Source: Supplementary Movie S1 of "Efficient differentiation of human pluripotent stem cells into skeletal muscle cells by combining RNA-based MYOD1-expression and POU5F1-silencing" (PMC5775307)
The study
The authors work with human pluripotent stem cells (embryonic and induced lines). They transfect synthetic mRNA encoding MYOD1, a master regulator of skeletal muscle, with or without an siRNA against the pluripotency factor POU5F1 (OCT4), and test what this does to cell identity. No DNA is integrated into the genome.

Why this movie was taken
It follows the appearance of living cells given both the POU5F1 siRNA and MYOD1 mRNA. In the protocol, the mixture is transfected on day 0 and MYOD1 mRNA alone again on days 1 and 2, in αMEM with 5% KnockOut Serum Replacement on laminin-fragment (iMatrix-511) coated plates. The single panel is a greyscale transmitted-light view that looks like phase contrast; there is no fluorescent marker. The file has 160 frames. No clock or scale bar is visible in the first and last frames, and the cell line, frame interval and exact days filmed are not stated.

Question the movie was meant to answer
Does the shape or arrangement of the cells change over time after this treatment, and if so, how?

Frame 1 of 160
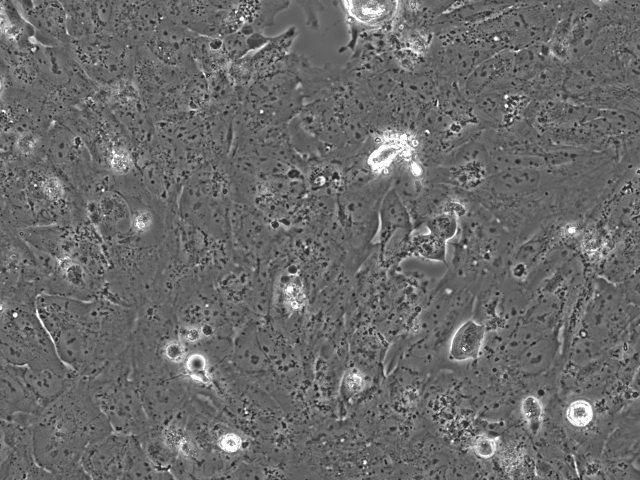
Human pluripotent stem cells normally grow as tightly packed epithelial colonies of small cells with scant cytoplasm, an identity held in place by a transcription network that depends on POU5F1. Here siRNA targets the POU5F1 transcript while synthetic mRNA lets the cytoplasm make MYOD1 directly. MYOD1 is known from other work to open and activate muscle genes, promote cell-cycle exit and prepare myoblasts to align and fuse. Because mRNA is short-lived, repeated doses are needed until the cell's own muscle programme takes over. The test is whether removing the old identity while imposing the new one reshapes the cells.

At this point the cells form a nearly confluent, flat sheet, broken by small patches of bare substrate, rather than compact, sharp-edged colonies. They have probably already left the typical pluripotent shape, though the filming day is unknown. Most are broad and polygonal with indistinct borders; a few are elongated, but no long parallel fibres are evident. Many contain dark cytoplasmic granules, possibly lipid droplets, lysosomes or transfection complexes, which phase contrast cannot distinguish. Scattered rounded, refractile cells and a blebbed cluster suggest some detachment or death, perhaps from transfection stress, although smooth round cells could be in mitosis.

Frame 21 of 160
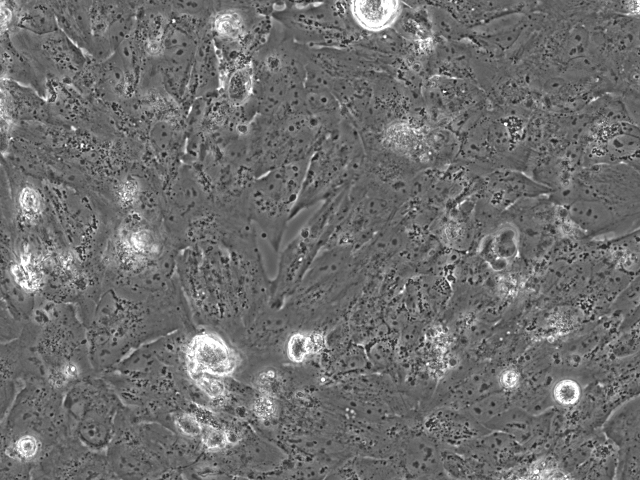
The cells stay joined in one sheet but constantly rearrange, and elongation is at most just beginning. The gap near the upper edge closes, reopens and closes again, and a new V-shaped gap opens near the centre between narrow cells. Such transient gaps fit cells that crawl and contract against their neighbours, with adhesions that give way and re-form. Around the new gap, several cells are drawn out into a fan, and a neighbouring cell's granules lie in rows, which suggests local polarity or tension. This could be an early effect of MYOD1, but most of the sheet remains broad and polygonal, and crowding alone could produce it.

Cell loss continues: refractile cells gather on the sheet, and a large rounded mass with small blebs appears among them, probably dying or detaching cells. The smooth round cell at lower right persists without dividing, making mitosis less likely than the first note allowed. The blebbed cluster gives way to a flatter granular patch, perhaps by breaking up or detaching.

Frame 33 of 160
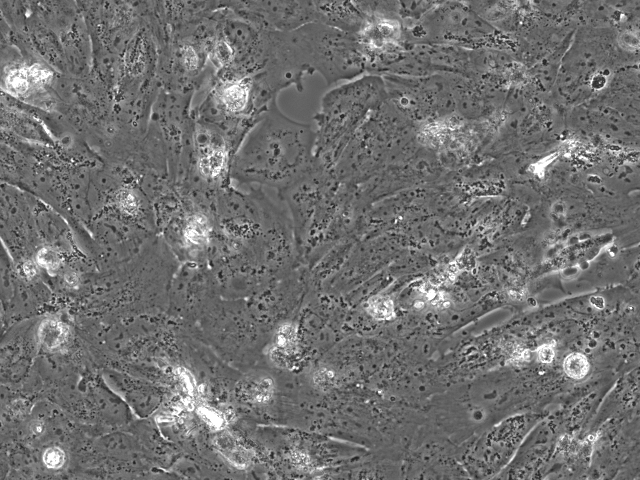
The sheet keeps remodelling, with the first modest signs of local alignment. The V-shaped gap closes, while another opens above it as a granular neighbour contracts, blebs and rounds up. That cell becomes two-lobed and then flattens again, so it may have divided, and thin, granule-poor lamellae partly fill the hole. Reversible contraction followed by spreading therefore makes these gaps. At the right, long slits separate narrow cells lying roughly parallel, and more slender cells appear at the left and lower right. This fits early myogenic polarisation, but tension or crowding could also do it; broad polygonal cells still predominate and fusion is not evident.

At the left margin, a flat granular cell rounds up on its retraction fibres, pinches in two by the next frame, and leaves two separate round cells that then flatten. This is almost certainly a division, so some cells have not yet left the cell cycle, as MYOD1 would eventually promote. Elsewhere, the large refractile mass first spreads into flat granular material, then gathers again as irregular, bright fragments, which fits dying cells but shows that the change is not one-way. The smooth round cell at lower right still does not divide.

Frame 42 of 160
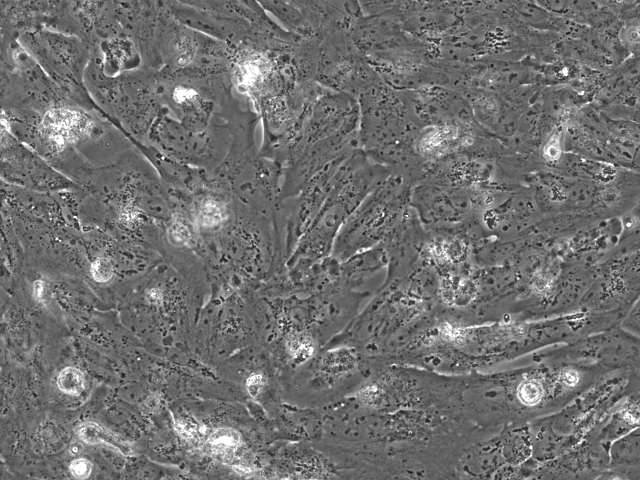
Elongation becomes more convincing here, though it remains local. At upper left, the sheet parts along a diagonal and leaves a very slender, phase-dark cell or process stretched between two openings, the clearest spindle-like form so far. In the centre, narrow granular cells lie side by side with slits between them, and at the right another narrow cell stays long as its bordering slits shift. Persistence through this remodelling favours real cell polarity, probably actin and microtubules reorganising as MYOD1 acts, but pulling by neighbours could also draw cells out. Broad cells still predominate, and fusion cannot be identified.

Contractility continues: the earlier upper gap closes quickly, then new gaps open nearby as refractile cells come together in a cluster and a granular neighbour at upper left shrinks from its surroundings. At lower left, a refractile, club-shaped cell appears and becomes granular, possibly partly detached. The smooth round cell at lower right still does not divide, again arguing against mitosis.

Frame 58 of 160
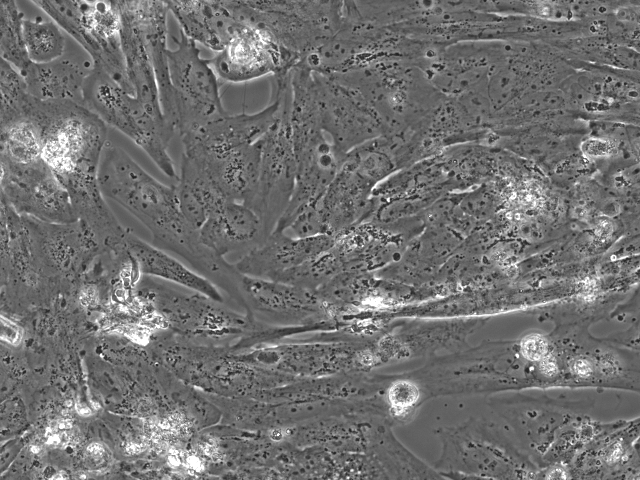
Elongation now spreads from isolated cells to groups, with neighbours sharing an axis. The narrow cell at the right becomes part of a long, nearly straight tract reaching toward the centre, while tapered, granular cells at the left converge on it diagonally. MYOD1-driven polarisation, with the cytoskeleton and adhesions reorganised along one axis, is a plausible cause, helped by mutual guidance and tension. The tract may be several cells end to end; fusion cannot be resolved, and broad cells remain. The slender form I stressed earlier at upper left was quickly lost as its gaps closed, so it was weak evidence for stable polarity.

Other cells are still dividing. At upper right, a granular cell rounds into a smooth ball and one frame later is a touching pair; at lower right, a blebbing cell rounds, pinches and leaves two bodies over the same few frames. A third, near the centre, rounds smoothly and becomes two unequal bodies before flattening, probably also a division. Cell-cycle exit is therefore incomplete while the long cells form. Late in the interval another cell at lower right, carrying a refractile cap, puts out dark blebs and rounds beside a widening gap. Such blebs also came before the division at lower right, so they do not by themselves mean death. Bare spaces become larger as cells narrow and retract, and fine threads, probably retraction fibres, cross one beneath the upper refractile mass.

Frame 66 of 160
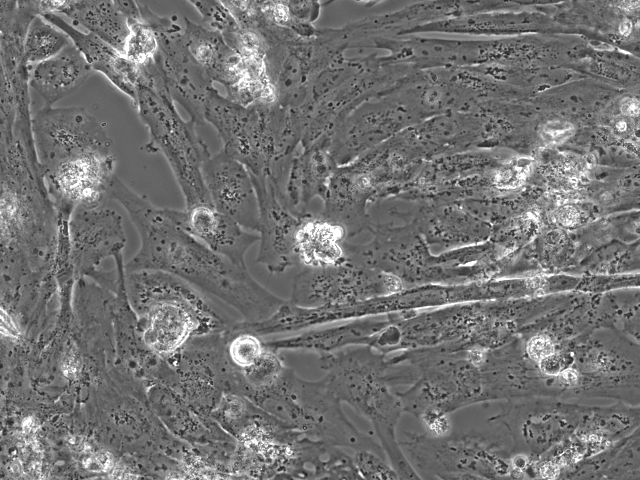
Alignment now holds over time as well as spreading, which makes a lasting polarity more credible than brief pulling by neighbours. The long tract persists throughout the interval and becomes a smoother, narrower band with nearly parallel edges and a tapered inner end, while cells at upper right lie along a similar axis. At the left, slender cells or processes emerge along a much steeper axis as slits open between them. This fits MYOD1-driven cytoskeletal reorganisation, with neighbours guiding each other locally. The tract could be one very long cell, a chain or an early myotube; without visible nuclei or a membrane merger, fusion remains unproven.

At upper left, a large gap opens and persists as bordering cells draw into narrow shapes. Below the tract's inner end, a granular cell contracts within one frame, stays a smooth ball for two, and is then a touching pair, so it most likely divides right beside the polarised band. The rounded cell at lower right becomes briefly two-lobed and then spreads as a flat granular body, leaving only the refractile cap it carried from the start; that is respreading, possibly after division, and not the death of the cell. A blebbed mass abruptly appears near the centre, probably a dying cell or drifting debris.

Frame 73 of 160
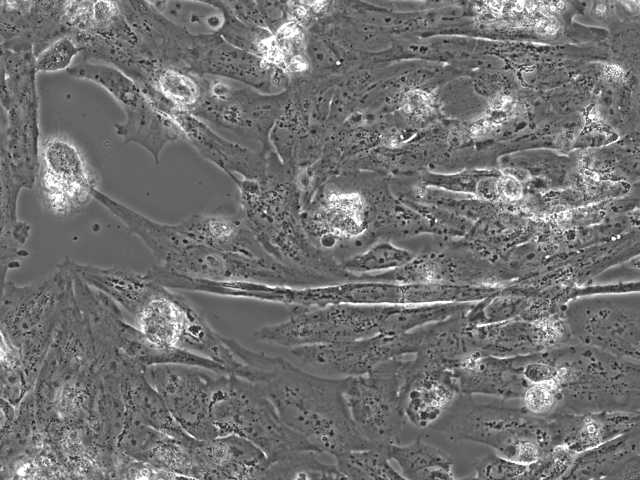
The cells now pull into taut bands that hold while the sheet around them tears back, so the population is polarising and contracting together. The long tract swings into a straighter line and its inner end extends further left. Its outer part splits into separate tapered segments with sheet between, which favours a chain of cells over one continuous myotube. Granular neighbours below it taper along the same axis, consistent with MYOD1-driven cytoskeletal reorganisation and contact guidance, though tension could contribute.

At upper left the gap expands to the left margin as flat cells withdraw, leaving the lower sheet drawn to a point. Along its upper edge, a cell rounds and blebs, then apparently flattens again and pushes spiky protrusions into the space, so rounding is not always death. The two-lobed cell by the tract spreads within one frame into broad, granular cytoplasm on the same spot, which completes the picture of a division followed by reattachment.

The central blebbed mass persists, so drifting debris is unlikely; its dark blebs later diminish. A cell at lower right contracts around dark globules, perhaps dying, though blebbing cells here can also round and recover.

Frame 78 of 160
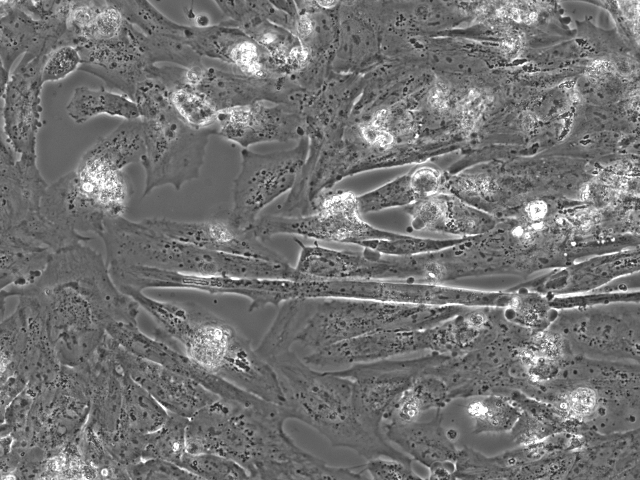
The sheet's retraction proves partly reversible, while elongated cells keep their axis. At upper left, the rounded cell beside the gap flattens into a granular, spread form. Broad, thin lamellae from it and the lower sheet cover the gap's lower part, so the pointed edge I described dissolves. Renewed actin-driven protrusion is likely, following release of contraction.

The long tract keeps its nearly straight course throughout this turnover, again favouring stable polarity over passing tension. The segment at its outer end advances, and the two tapered tips draw closer without visibly joining. A granular cell with dark blebs rounds up at the junction, so a chain of cells still fits better than one myotube. In the centre, new spindle-shaped cells become exposed as slits open around them; MYOD1 could drive this, but pulling at their tips may contribute.

The dark-globuled cell at lower right shrinks to a small remnant, supporting death, while small refractile bodies newly appear above the tract. Two cells near the centre round up, but no division is evident.

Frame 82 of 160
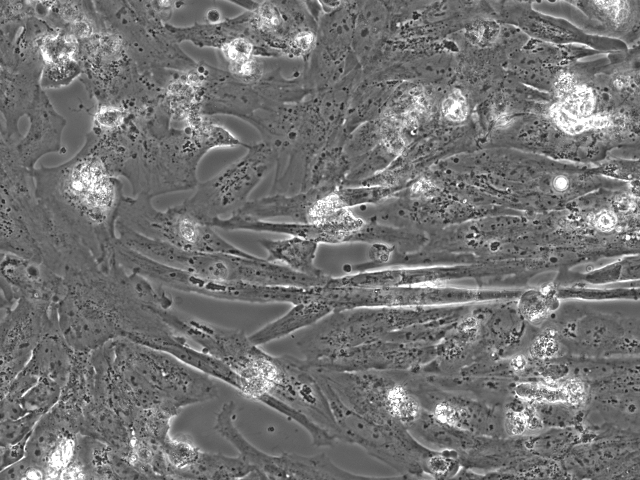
The sheet heals its large tear while its long cells keep their axis, so spreading and polarised shape coexist. At upper left, broad, thin lamellae advance from both sides and reduce the gap to narrow remnants, probably by actin-driven protrusion. A granular cell projecting into the gap contracts into a spiky, refractile ball rather than helping cover it, so neighbours do most of the closing.

The tract stays nearly straight, and slender cells above it lie more closely parallel, supporting polarity that spreads by contact guidance, plausibly under MYOD1. A second long band emerges diagonally at lower left as a gap widens below it, so alignment remains local rather than uniform. The rounded cell still covers the tract's junction, hiding whether the tips meet, and fusion remains unproven.

Near the centre, a smooth round cell stays rounded, then disappears without visible daughters, having flattened or detached. At upper right, a large, irregular refractile mass newly gathers, probably contracting or dying cells.

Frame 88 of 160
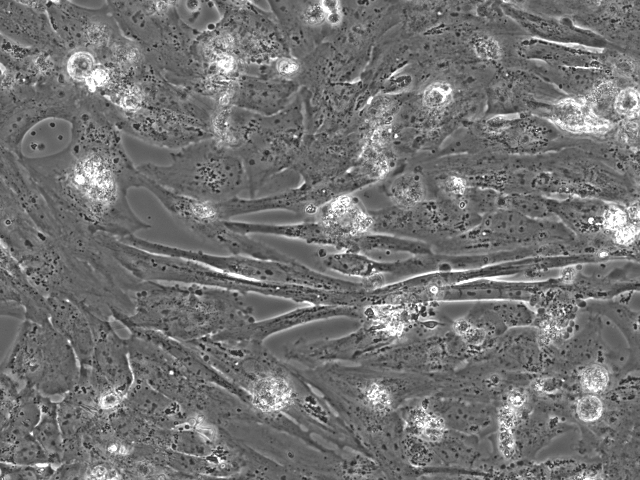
The long cells become a cohesive bundle while the sheet around them keeps turning over. Several slender cells fan out at the left and converge into closely apposed bands near the centre. The upper band now runs on toward the right margin, along a line where separate segments lay before. This is the strongest sign yet of shared polarity, plausibly MYOD1-driven cytoskeletal reorganisation reinforced by contact guidance. The rounded cell shifts below the tract and flattens into a granular, dark-blebbed form, and the band looks nearly continuous past the old junction. End-to-end contact would look the same, so fusion remains unproven.

Spreading heals most tears: flat cells fill the wedge below the tract, the upper-left tear shrinks to a smooth oval, and the lower-left gap largely closes. A gap beneath the tract at the right opens beside a briefly visible, swollen round body, then mostly fills, so contraction or detachment is still followed by re-covering. A refractile, blebbed mass abruptly appears under the central bundle and stays, probably a dying cell.

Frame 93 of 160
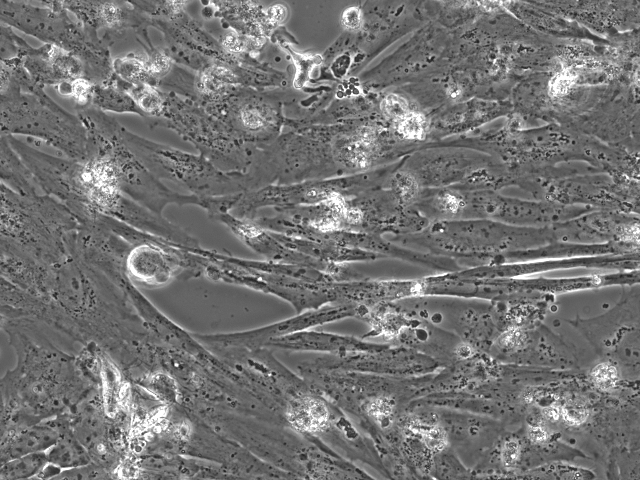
The shared axis spreads through the left half of the field, so that most of the sheet now belongs to one aligned population. Slender cells at upper left, where cells fanned out steeply before the large tear, now lie along the diagonal that feeds the bundle; cells refilling the torn area have taken up a new direction instead of restoring the old one. Guidance by the existing bundle is a likely reason, with MYOD1-driven elongation making cells long enough to respond. The bundle's bands stay long and straight to the right margin through another round of abrupt contractions. Above it, broad cells lie as parallel lens shapes with narrow spaces opening and partly refilling between them. Fusion is still not demonstrable.

Below the bundle's left end, a broad granular cell forms dark blebs, seems to flatten again, and then a large refractile round cell abruptly appears there beside a wide gap. It is probably the same cell entering division, because blebbing came before rounding in an earlier dividing cell, though death is possible. At the top, another cell blebs and shrinks into a branched, refractile form as a gap opens, probably dying. At lower left, elongated refractile bodies suddenly appear and clump, perhaps folding or detaching cells. Meanwhile the upper-left oval hole closes to a slit, so spreading still repairs losses.

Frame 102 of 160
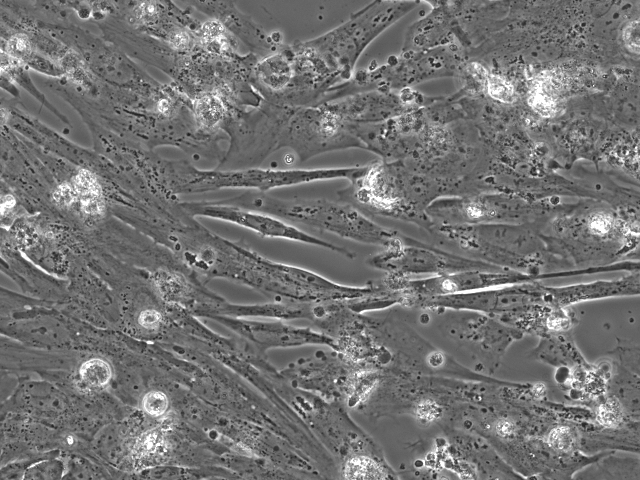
Individual cells now separate from the sheet as true spindles, so polarity belongs to single cells as well as to the bundle. As the central gap widens stepwise, it exposes a straight, narrow granular cell and, below it, a bipolar cell with a swollen middle, probably its nucleus, and a long right-hand tip ending free over bare substrate. A free tip makes stretching by neighbours less likely and resembles a mononucleated myoblast, plausibly under MYOD1 control. The bundle still runs to the right margin, and parallel slender cells fan out below its left end; fusion remains unproven.

The refractile round cell beside that end becomes a smooth ball, pinches into two lobes for one frame, then appears again as a single ball of nearly its former size before it flattens. It was therefore probably in mitosis and not dying; whether the furrow regressed, leaving one cell, or one daughter lay over the other cannot be told. Thin lamellae largely refill its neighbouring gap. The branched cell at the top also becomes smoothly round, then granular, so my reading of death was premature. At lower left, the refractile clump resolves into separate, drifting round cells, favouring detachment over folding. A new wide gap opens beside dark-blebbed cells at right.

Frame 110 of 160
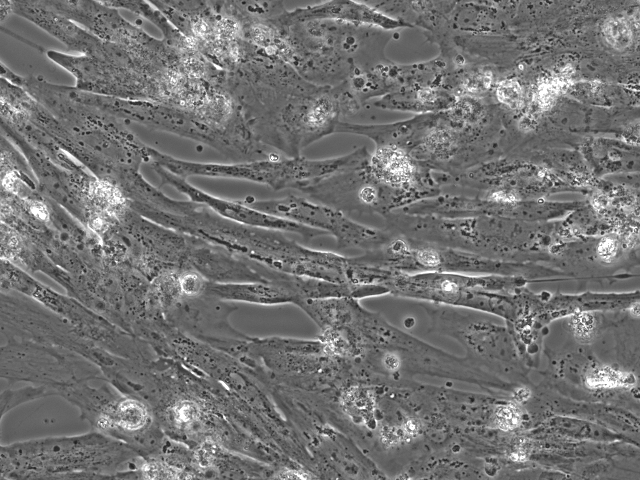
The aligned cells now form one continuous, curving field: slender cells running diagonally from the upper left bend into the horizontal bundle, consistent with MYOD1-driven polarity spreading by contact guidance. The isolated spindle keeps its long axis as its gap narrows and neighbours settle beside it, so its shape does not depend on open space.

At the right, the upper strand thins progressively to a beaded thread with a small swelling at its inner end. It was more likely a cell's process, now retracting or being stretched, than part of a continuous myotube, which weakens the near-continuity I stressed earlier. The lower band stays thick, but fusion remains unproven.

The dark-blebbed cell beside the right-hand gap quickly contracts into a refractile clump, probably dying, and thin lamellae then cover much of the space. A granular cell under the bundle draws into a downward point, perhaps tethered there. The two smooth round cells at lower left never divide, arguing against mitosis, while new gaps open nearby and below the bundle.

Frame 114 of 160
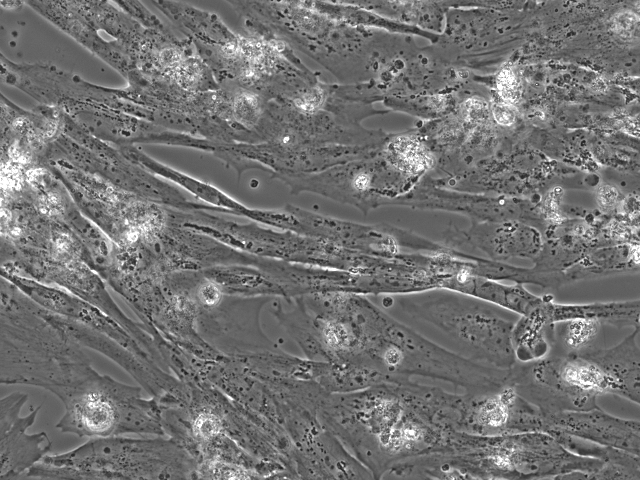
At least one broad cell above the bundle probably divides, so cell-cycle exit seems incomplete even as its neighbours stay polarised. The flat granular cell narrows into a lens, tearing open a long gap, then becomes a smooth ball. Next, two flat granular cells lie side by side there, with thin lamellae spreading into the space. The split itself is not captured, so one cell respreading beside an existing neighbour remains possible.

The isolated spindle keeps its axis and swollen middle as the gap above it widens, and the bundle's lower edge forms one smooth, taut line. Both fit stable, MYOD1-driven polarity; fusion remains unproven. The beaded thread no longer crosses its gap, having retracted or joined the sheet edge.

The downward-pointed cell swells into large dark blebs and contracts, so it is probably dying rather than simply tethered. Refractile cells also gather at the left margin, while lamellae refill the gap beneath the bundle and a jagged one enters the lower-left gap.

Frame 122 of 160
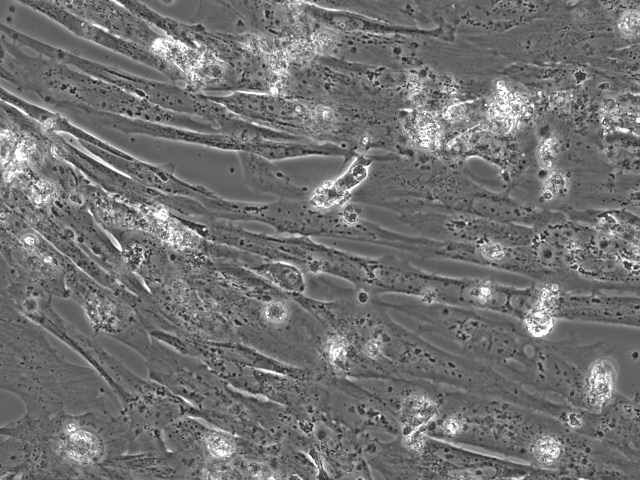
The polarised field becomes denser and more uniform, with long cells packing side by side. The isolated spindle comes to lie against the bundle below the central gap, while broad cells above it narrow into parallel, tapered forms and a slender cell is exposed between gaps at lower left. MYOD1-driven polarity reinforced by contact guidance remains the likely cause.

As the dark-blebbed cell lets go, the kinked lower band straightens into a thick strand reaching the right margin. It holds several rounded compartments, and by the end of the interval a dark border with branched ends runs straight across it between two of them. Adjoining cells packed end to end are therefore likelier than nuclei in one myotube, though only a membrane label could settle it. The dark-blebbed cell briefly respreads with a ragged edge, then contracts into a compact, refractile body; death is still likely, but its course was not steady.

Another cell abruptly contracts into a refractile, dark-blebbed rod at the right end of the central gap, perhaps dying. Lamellae mostly cover the jagged lower-left gap, and the two round cells there still have not divided.

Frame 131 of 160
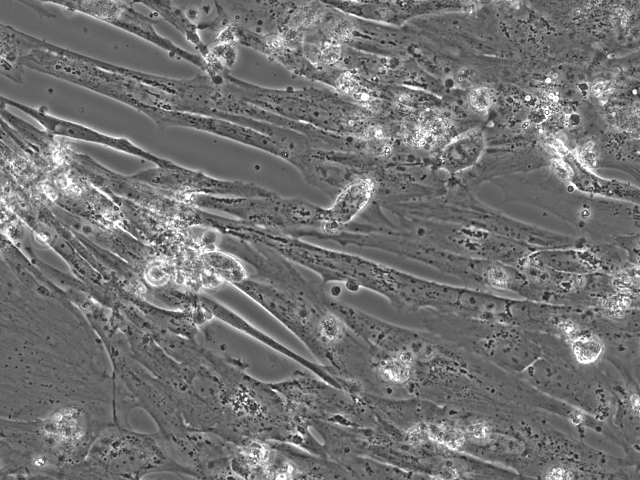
The bundle comes under enough tension to tear, yet its cells keep a common axis. Late in the interval a refractile, blebbed clump gathers abruptly below its left end and two long slits open beside it, leaving a straight strand between them. Sudden actomyosin contraction or death within the clump probably broke local adhesions. A lens-shaped cell lying in the lower part of the bundle is caught against the clump as it gathers. The isolated spindle can no longer be followed among its packed neighbours, so its stability is untested here.

At upper left, neighbouring cells narrow into parallel strips as gaps lengthen between them, consistent with MYOD1-driven polarity. The lower band stays straight while lamellae fill most of the space beneath it, and at least two transverse borders with branched ends persist across it, which favours several cells joined end to end; fusion is unproven.

The refractile rod by the central gap partly spreads with spiky edges, then becomes a smooth oval, weakening my reading of death. A very flat cell at lower left persists with fine striations, probably stress fibres, so the response is not uniform.

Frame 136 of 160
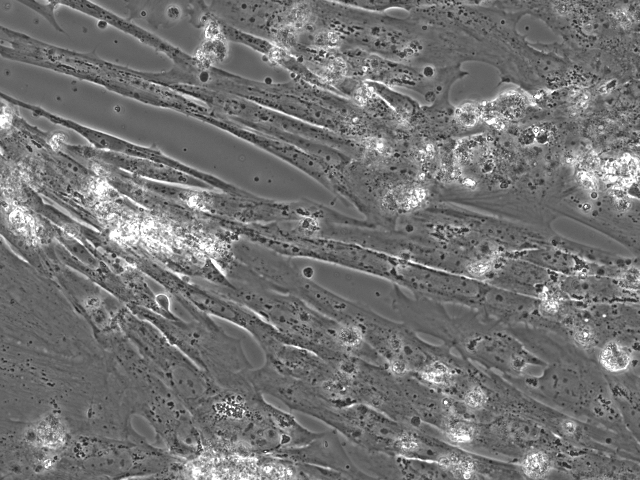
The bundle repairs its tear without losing its axis, so shared polarity seems to survive even loss of adhesion. The blebbed clump first tightens into a compact, refractile mass as the slits beside it narrow, then lengthens along the bundle while slender, parallel cells close in beneath it. Spreading and sliding of aligned neighbours probably does the sealing, plausibly sustained by MYOD1. The clump remains refractile, so dying cells may be carried on top of living ones.

At upper left, cells bordering the long gap draw into straight, tapered strips, and the gap sharpens to a point. The oval cell at its right end rounds, then flattens into a granular patch, so my earlier call of death looks wrong. The lower band keeps its course and now lies closely against its upper neighbour; fusion remains unproven.

Turnover continues at upper right, where refractile cells gather as a gap opens and others bunch at the margin, while lamellae cover much of the space below. The striated flat cell at lower left still has not elongated.

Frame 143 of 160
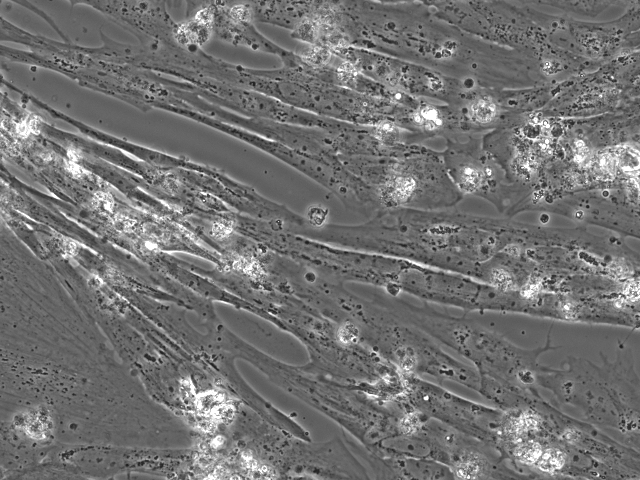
The living bundle stays aligned as the refractile material on it comes away, which fits dying cells resting on a polarised layer. The clump keeps lengthening along the bundle, then abruptly breaks up at the end, exposing slender, nearly parallel cells between scattered refractile remnants. Detachment is the likeliest reason for so sudden a loss, though some cells may have respread.

At lower left, a flat granular cell beside the bundle suddenly balls up into a refractile mass, probably dying or contracting. New gaps nearby expose a tapered cell ending in a free tip, more evidence for MYOD1-driven polarity that neighbours' pulling does not explain. The striated flat cell still has not elongated.

The sheet pulls away beneath the lower band at right, leaving a smooth, taut edge and branched processes, so the band holds under tension; fusion remains unproven. At upper right, granular cells contract into dark-blebbed clusters beside star-shaped, stretched neighbours, so cell loss and polarisation continue together.

